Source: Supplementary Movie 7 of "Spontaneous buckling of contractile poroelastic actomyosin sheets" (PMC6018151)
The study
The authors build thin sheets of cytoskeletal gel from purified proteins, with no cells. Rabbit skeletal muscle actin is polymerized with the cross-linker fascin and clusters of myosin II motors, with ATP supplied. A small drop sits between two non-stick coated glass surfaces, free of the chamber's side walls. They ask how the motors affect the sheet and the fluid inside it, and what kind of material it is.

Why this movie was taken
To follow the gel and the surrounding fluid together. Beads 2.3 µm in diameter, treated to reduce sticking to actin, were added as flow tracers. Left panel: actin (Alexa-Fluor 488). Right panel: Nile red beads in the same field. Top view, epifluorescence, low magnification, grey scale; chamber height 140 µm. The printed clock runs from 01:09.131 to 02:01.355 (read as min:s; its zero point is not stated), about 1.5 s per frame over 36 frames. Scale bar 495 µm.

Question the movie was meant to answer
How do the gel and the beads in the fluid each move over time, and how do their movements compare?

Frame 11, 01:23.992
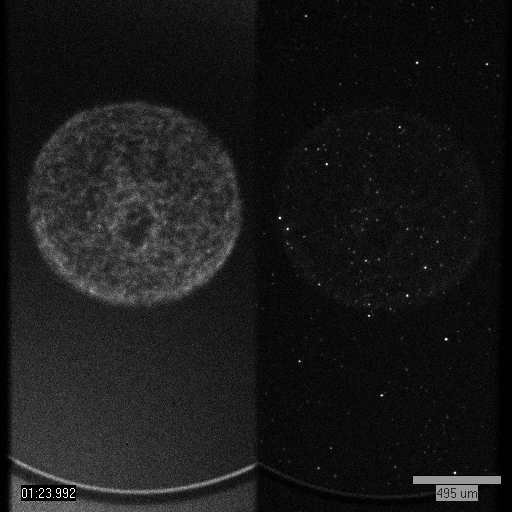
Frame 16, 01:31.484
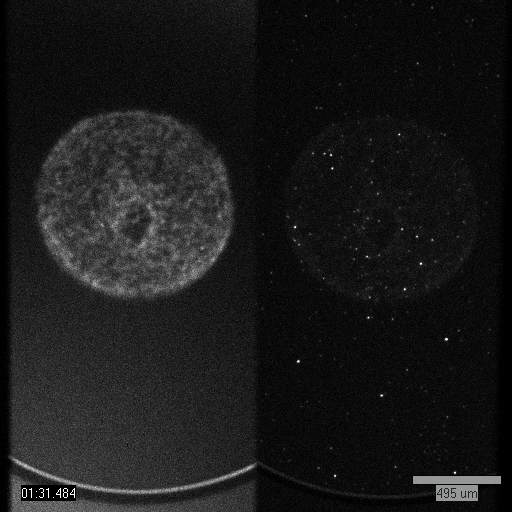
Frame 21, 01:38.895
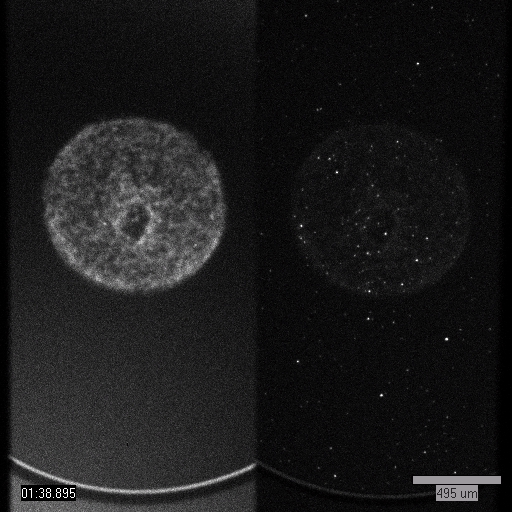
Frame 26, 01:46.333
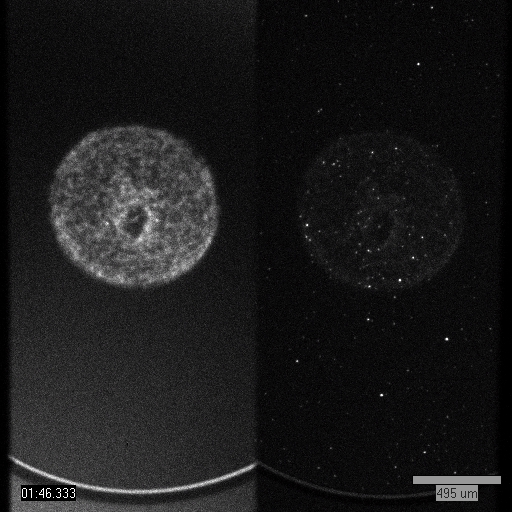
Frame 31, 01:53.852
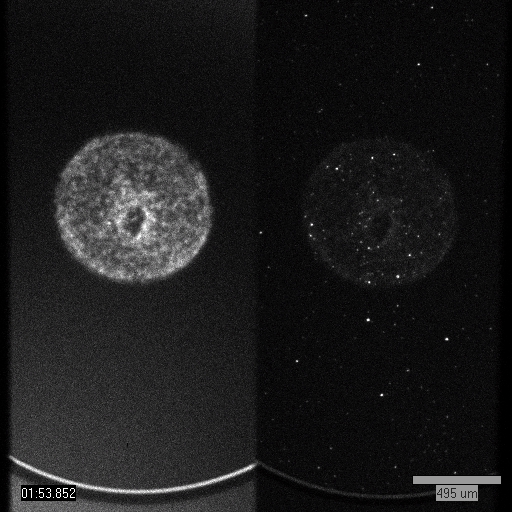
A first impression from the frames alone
One bead is drawn into the gap and then shot out of it. A bead runs about 95 µm from the gap border into the gap, several times faster than nearby mesh, and is later ejected about 180 µm toward the nearest rim between two frames (more than 100 µm/s), while a fainter spot, probably the same bead, then slows. The gel contracts smoothly throughout, so a reversal and burst are not expected from steady drainage. The gap could be a vertical conduit joining inflow on one face to outflow on another, or pressure may build and release through a pore. The identity of the bead across the jump is probable, not certain.

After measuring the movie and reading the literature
Tracer bead enters gel gap, then shoots outward
In a shrinking sheet of actin and myosin, one tracer bead slid into the central gap several times faster than the nearby gel and was then swept out past the gel edge at over 100 micrometres per second; a second bead left by nearly the same path about 23 seconds earlier, so a lasting outflow is more likely than a one-off burst, but depth was not measured.

A contracting actomyosin gel squeezes out the fluid it holds. The first reader noticed one tracer that seemed to be pulled into the central gap and shot out again, and asked whether pressure was released in a burst. Neither of the two decisive tests, depth and dense sampling in time, can be run on this movie.

The movement itself is real. The bead stayed near the gap border at 2-3.5 µm/s, close to the mesh, then from frame 15 slid about 105 µm into the gap at up to 17 µm/s, while the mesh there moved at 1-2 µm/s. Its distance from the gel centre fell from 187 to 131 µm. Between frames 21 and 22 it moved 176 µm toward the near rim, 118 µm/s, then slowed, left the gel and stopped about 120 µm outside it. It is near certain to be one bead across the jump; the next link, where it dims more than threefold, is likely.

A burst is not the simplest reading. A second bead left the same gap edge along nearly the same curve 23 s earlier, peaking at 62 µm/s. A third, well clear of the gap, drifted inward, turned and left at up to 60 µm/s. Mesh beads beside the path did not jolt. I think the bead slipped from gel-linked fluid into an outflow that was already there. This rests on two beads on one route, whose peaks differ twofold, so steadiness is inferred. A wider count of outward tracks was meant to support it, but gave no more chains than shuffled frames, and I do not use it.

The paper already plots most of this. Fig. 3 and Supplementary Fig. 10 show beads of this gel that are slow, peak at about 60-125 µm/s, then slow, one of which appears to be my second bead. The authors read this as poroelastic drainage and put uneven speeds down to pores.

What remains is the inward leg, which neither the paper passages nor the papers I found describe. It is rare: 1 of 114 linked tracks inside the gel ran inward clearly faster than the mesh. The gap could join an inflow to the outflow, or this bead could have met a local eddy or pore. The only other bead movie does not show a gap. Fast imaging with many tracers and a second focal plane would decide.

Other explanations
1. Pressure builds and is released through a pore: about 10%. For: a single 118 µm/s step, B's peak twice A's. Against: A's similar exit 23 s earlier, bead C, no mesh jolt. 1.5 s sampling cannot exclude a burst in the fluid alone.
2. The gap is a vertical conduit joining an inflow to an outflow: about 20%, compatible with the main account. For: B's inward run at up to 17 µm/s, exit past the gap's lower edge, dimming. Against: inward leg in 1 of 114 tracks; C turns without the gap; no depth data.
3. An actin-poor lane within the sheet guides the exit: about 15%, also compatible. Against: summed actin is not lower on the path than beside it; a lane at one depth stays possible.
4. Two different beads: <3% across 21-22, about 10% across 22-23.
5. Drift, focus jump or splice: very unlikely; neighbours are continuous and frame differences even.

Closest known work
PMC6018151 (source, opened) is nearest: same movie; slow-fast-slow outward beads at >100 µm/s are plotted. Left as new: one bead's inward run into the gap before leaving.
PMC7173961 (passages opened): model of contracting actomyosin in droplets; fluid is pulled in with the network and returns where network is sparse. Similar return flow; differs: model, droplet, no gap or tracer jet in the passages read.
PMC4057197, PMC6688797 (abstracts only): active poroelastic Physarum models; general kind.
PMC10097772 (abstract only): contraction-linked haemoglobin jet from red cells; different system.
Searches found no report of a tracer drawn into a gap of a contracting gel and expelled.

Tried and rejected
Automatic outward chains: no more than in shuffled frames (10 v 18-70 or more); dropped except for bead A, checked by eye. Shuffling also moves mesh beads, so it is a harsh control; time reversal turns the mesh outward and is not a valid one. Affine fits: fitted centre wanders by several pixels, so only local speeds are used. First two automatic radii were wrong and replaced by estimates. Spot elongation at frame 22 (sd y 1.19, x 0.98) is like other spots: no motion blur shown. Actin-free lane: not found. Circle tracking in Movie 8 followed the printed annotation and failed in frames 1-3; not used.

